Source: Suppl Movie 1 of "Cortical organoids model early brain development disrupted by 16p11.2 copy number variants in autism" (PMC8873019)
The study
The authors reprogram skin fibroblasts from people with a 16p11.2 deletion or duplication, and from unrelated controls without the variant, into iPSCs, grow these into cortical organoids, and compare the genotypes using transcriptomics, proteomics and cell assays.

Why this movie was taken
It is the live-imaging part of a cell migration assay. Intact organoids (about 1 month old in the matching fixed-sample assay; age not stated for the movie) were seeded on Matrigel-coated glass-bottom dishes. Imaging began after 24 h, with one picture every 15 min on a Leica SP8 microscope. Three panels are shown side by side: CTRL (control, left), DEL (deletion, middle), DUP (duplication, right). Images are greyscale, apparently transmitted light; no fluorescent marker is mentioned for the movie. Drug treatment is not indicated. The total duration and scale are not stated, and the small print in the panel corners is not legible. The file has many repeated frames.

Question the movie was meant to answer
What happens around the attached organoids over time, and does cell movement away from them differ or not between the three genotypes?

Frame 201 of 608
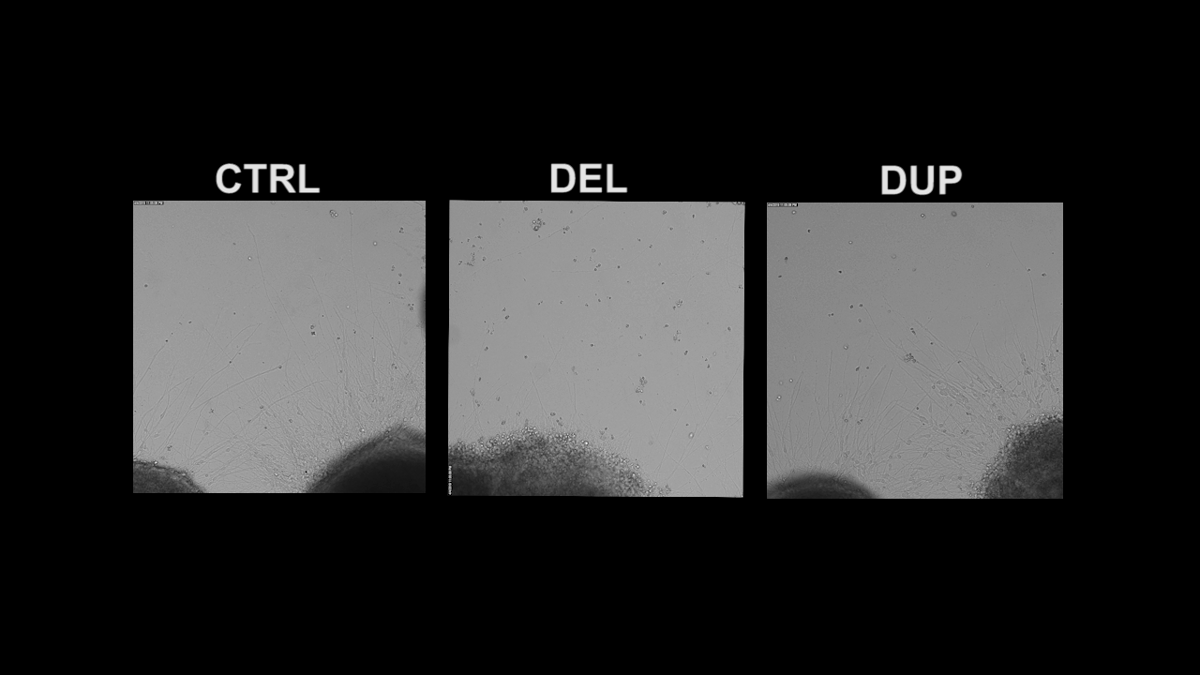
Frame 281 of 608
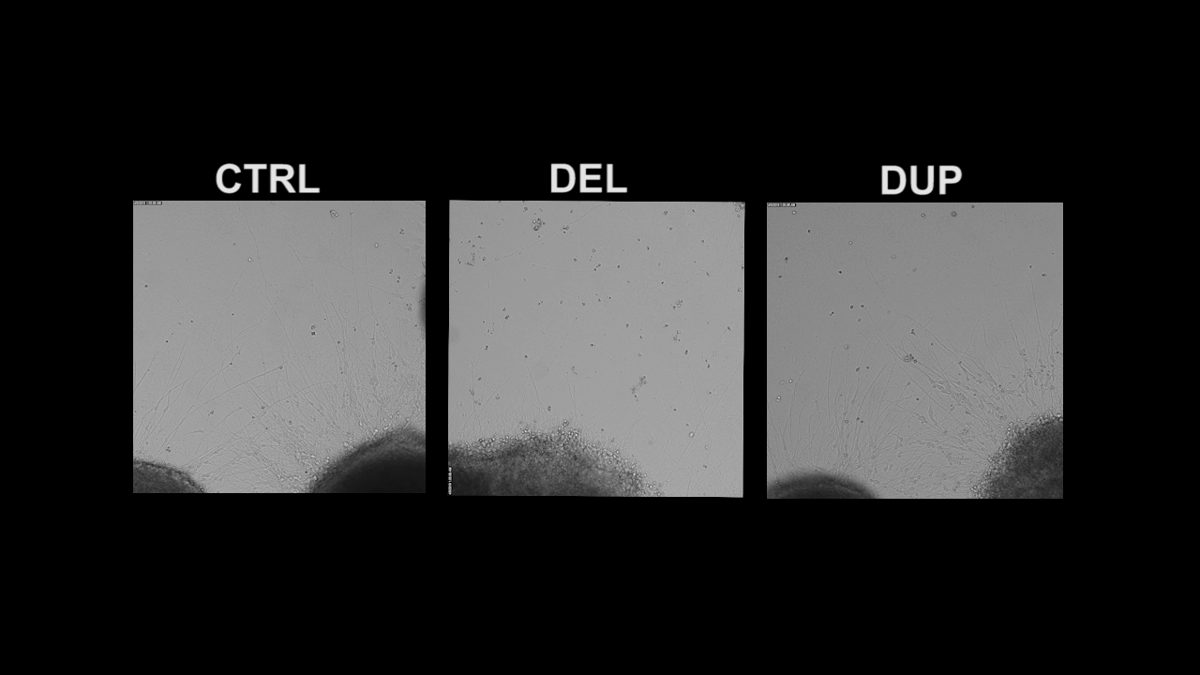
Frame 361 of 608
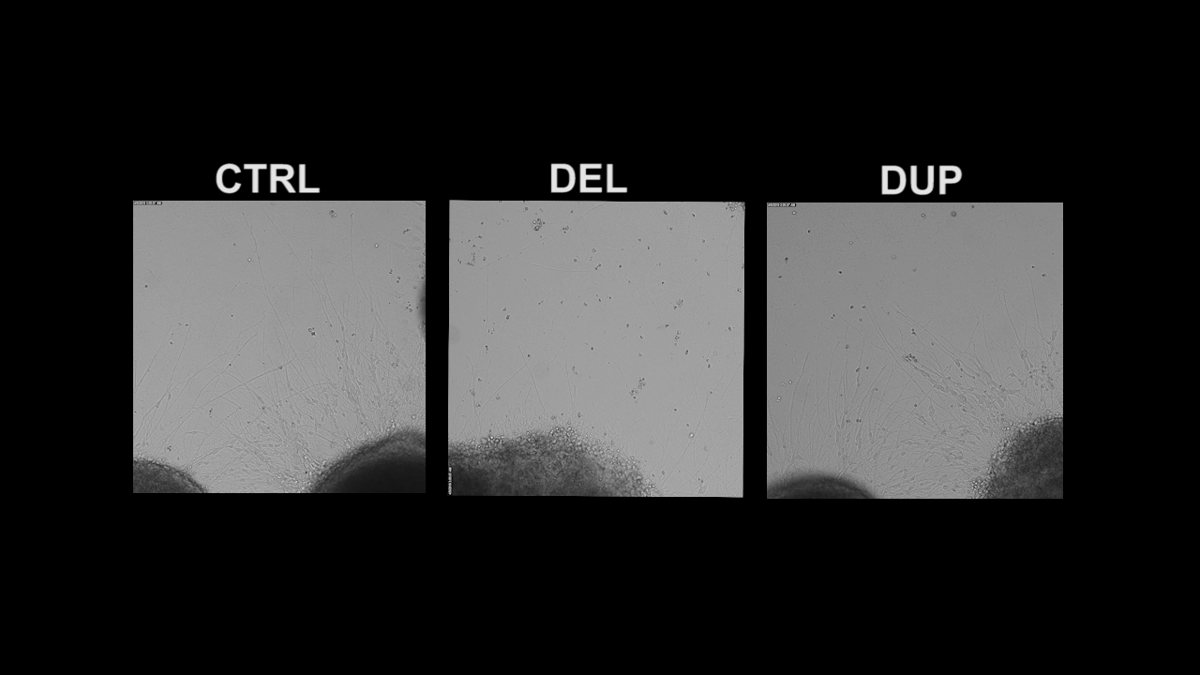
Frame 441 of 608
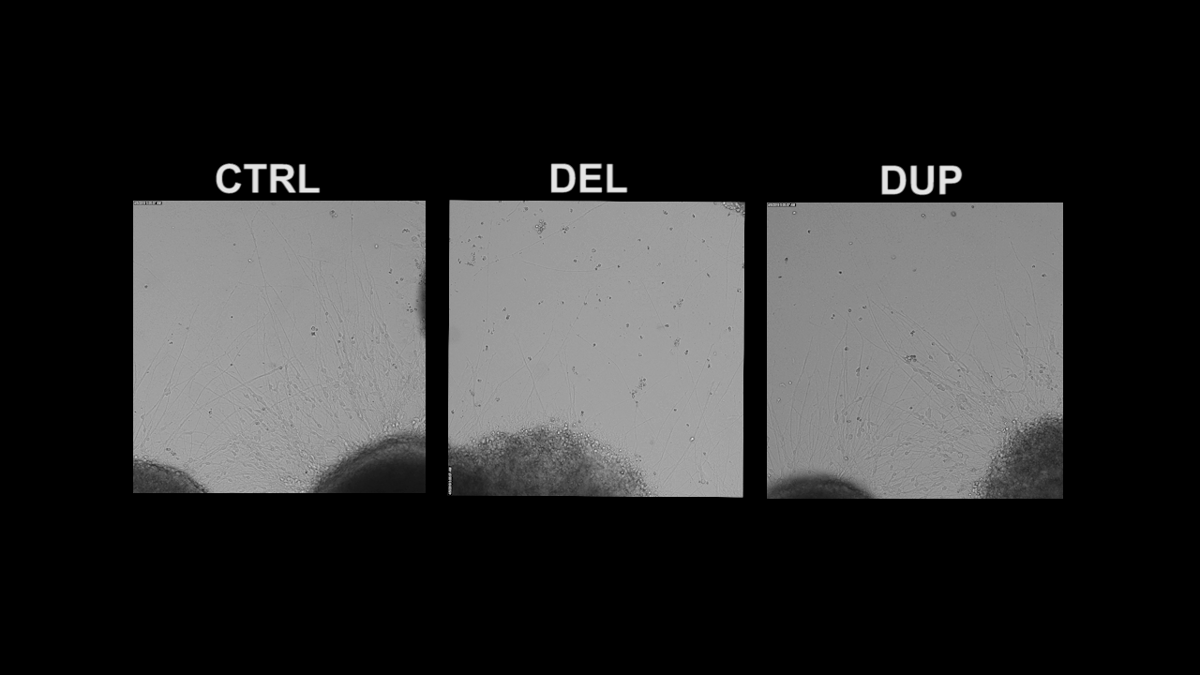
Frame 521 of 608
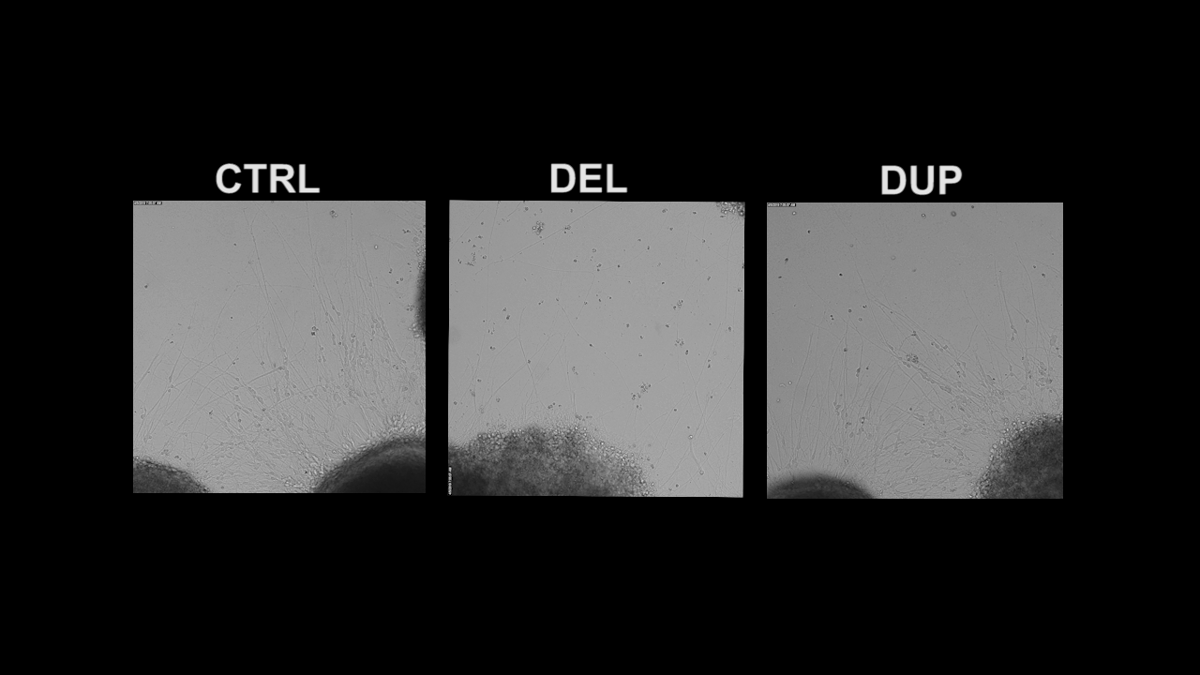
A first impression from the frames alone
A second granular cell mass enters the deletion field. Seen: a granular patch appears in the far corner by about frames 201-309 and covers more of that corner by 481-601, while scattered bodies nearby stay roughly in place. The notes do not describe it. It resembles the visible organoid's rim. Inference: another deletion organoid or cell sheet may be spreading, sliding or shedding cells into view. This matters because the field was read as showing almost no outward movement, and this mass could also be the source of the far arching fibres. If it is spreading, poor exit from the visible rim is not shared by all deletion tissue in the dish.

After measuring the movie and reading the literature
Second cell mass creeps into deletion field corner
In the one deletion field shown, a second clump of cells, probably the edge of a neighbouring organoid, advances into the far corner over about the last ten hours; whether it spreads or slides could not be tested, and a similar mass enters the control field, so it says little about genotype.

Untested first: whether the mass spreads or slides. That needs tracked cells or the uncropped tile, and my matching of its cells gave no consistent direction. There is one such mass, in one deletion field, with no other movie.

The first reader saw a granular mass come into the corner opposite the deletion rim. That is correct. The film holds 61 distinct images, about 15 h at the stated interval. A few dark bodies lie on that edge from the start. From about frame 161 round, sharply focused cells appear, and by the end they form a packed wedge. Its area goes from 20 pixels or fewer to 372, with a retreat from 102 to 55 between frames 261 and 301. The same measure stays flat in three other deletion windows and two duplication windows. Fixed bodies shift by about half a pixel at most and keep their sharpness nearly unchanged, so neither stage nor focus explains it.

The mass is not a rigid clump drifting by. In two patches, 0 of 12 image pairs match at 0.75 or better, while an artificial slide of the same texture always does. Edge cells of the main rim match just as poorly. Fine processes fan out from the mass late on. I infer the spreading edge of a neighbouring organoid, at about 60%. Against me, the corner darkens progressively from the edge inward, as it would if a whole organoid slid or settled into view with its surface cells rearranging (about 30%). Loose shed cells are less likely.

It says little about genotype. In the control field a mass also pushes in from the right edge, blurred and then sharp (dark pixels 35 to 687). The deletion mass stays packed, whereas the authors follow single neurons along fibres (Fig. S26). So the first reader's wider point, that other deletion tissue exits well, is not shown. The main deletion rim itself moves out by several pixels and partly back.

Some far fibres enter near this corner before the mass is visible; others enter from the right edge or further along the top. I did not trace any to its cell.

The passages read and every migration figure, including S25-S27, S29 and S30, do not describe the mass. The nearest paper is the source itself; collective movement of neural aggregates is also published (PMC8129100; PMC3222678). What is left as new is a detail: a second mass enters this field. The use is a caution that its cells and fibres may come from more than one organoid.

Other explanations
1. Whole neighbouring organoid sliding, settling or sagging into view while its surface cells rearrange (about 30%). For: darkening follows the front; the CTRL edge mass goes from blurred to sharp as it enters, as a settling body would; no cell velocity. Against: DEL cells are focused on first entry; a purely rigid slide fails 0 of 12 pairs at tested speeds. 2. Shed or loose cells piling up (about 8%). For: round cells, many scattered bodies. Against: continuous front, fanning processes, neighbouring bodies stay put. No viability label. 3. Pull by fibres between the two tissues as main cause (about 2%). For: a fibre reaches the edge near the corner before the mass. Against: no test of tension possible. 4. Stage shift, crop, focus or encoding (<1%): drift no more than about 0.5 px, sharpness without trend, other windows flat. Far fibres: by eye, at least one descends near the corner by about frame 101 before the mass shows, others enter from the right edge by frames 41-121 and one further left on the top edge. The corner is not the only source; fibres were not counted or traced to a cell body.

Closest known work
Nearest: PMC8873019, the source (opened, passages): same assay and movie; fibres then neurons leave attached organoids, less far in DEL. Left as new: only that one DEL field is entered by a second packed mass. PMC8129100 (opened, passages): adhered 3D neuron-astrocyte cultures aggregate and contract collectively; same in collective movement of neural tissue, differs in confinement and in contracting rather than advancing. PMC3222678 (opened, abstract and introduction): rat neurons on Matrigel-coated surfaces cluster by collective migration; dissociated cells, not organoid edges. PMC11024480 (opened, passages): live migration assay at 15-min intervals of patient neural stem cells; 2D, bipolar disorder. PMC6514079 (summary only, not opened): intestinal organoids move through Matrigel and fuse. PMC10110424 (summary only, not opened): 16p11.2 deletion raises variability in ventral organoids.

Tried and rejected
First segmentation started below the true panel top and missed most of the patch; redone in a check. First rigid-shift test was edge-biased and its downward displacement is not used; redone with symmetric windows and with synthetic slides at 1, 2 and 4 times front speed. Drift, focus, crop and repeated frames rejected as causes. Slides faster than the 5-px search range per image were not tested; the front itself moves well under 1 px per image. The claim that growth is monotone was dropped. The mass as sole source of far fibres was rejected.

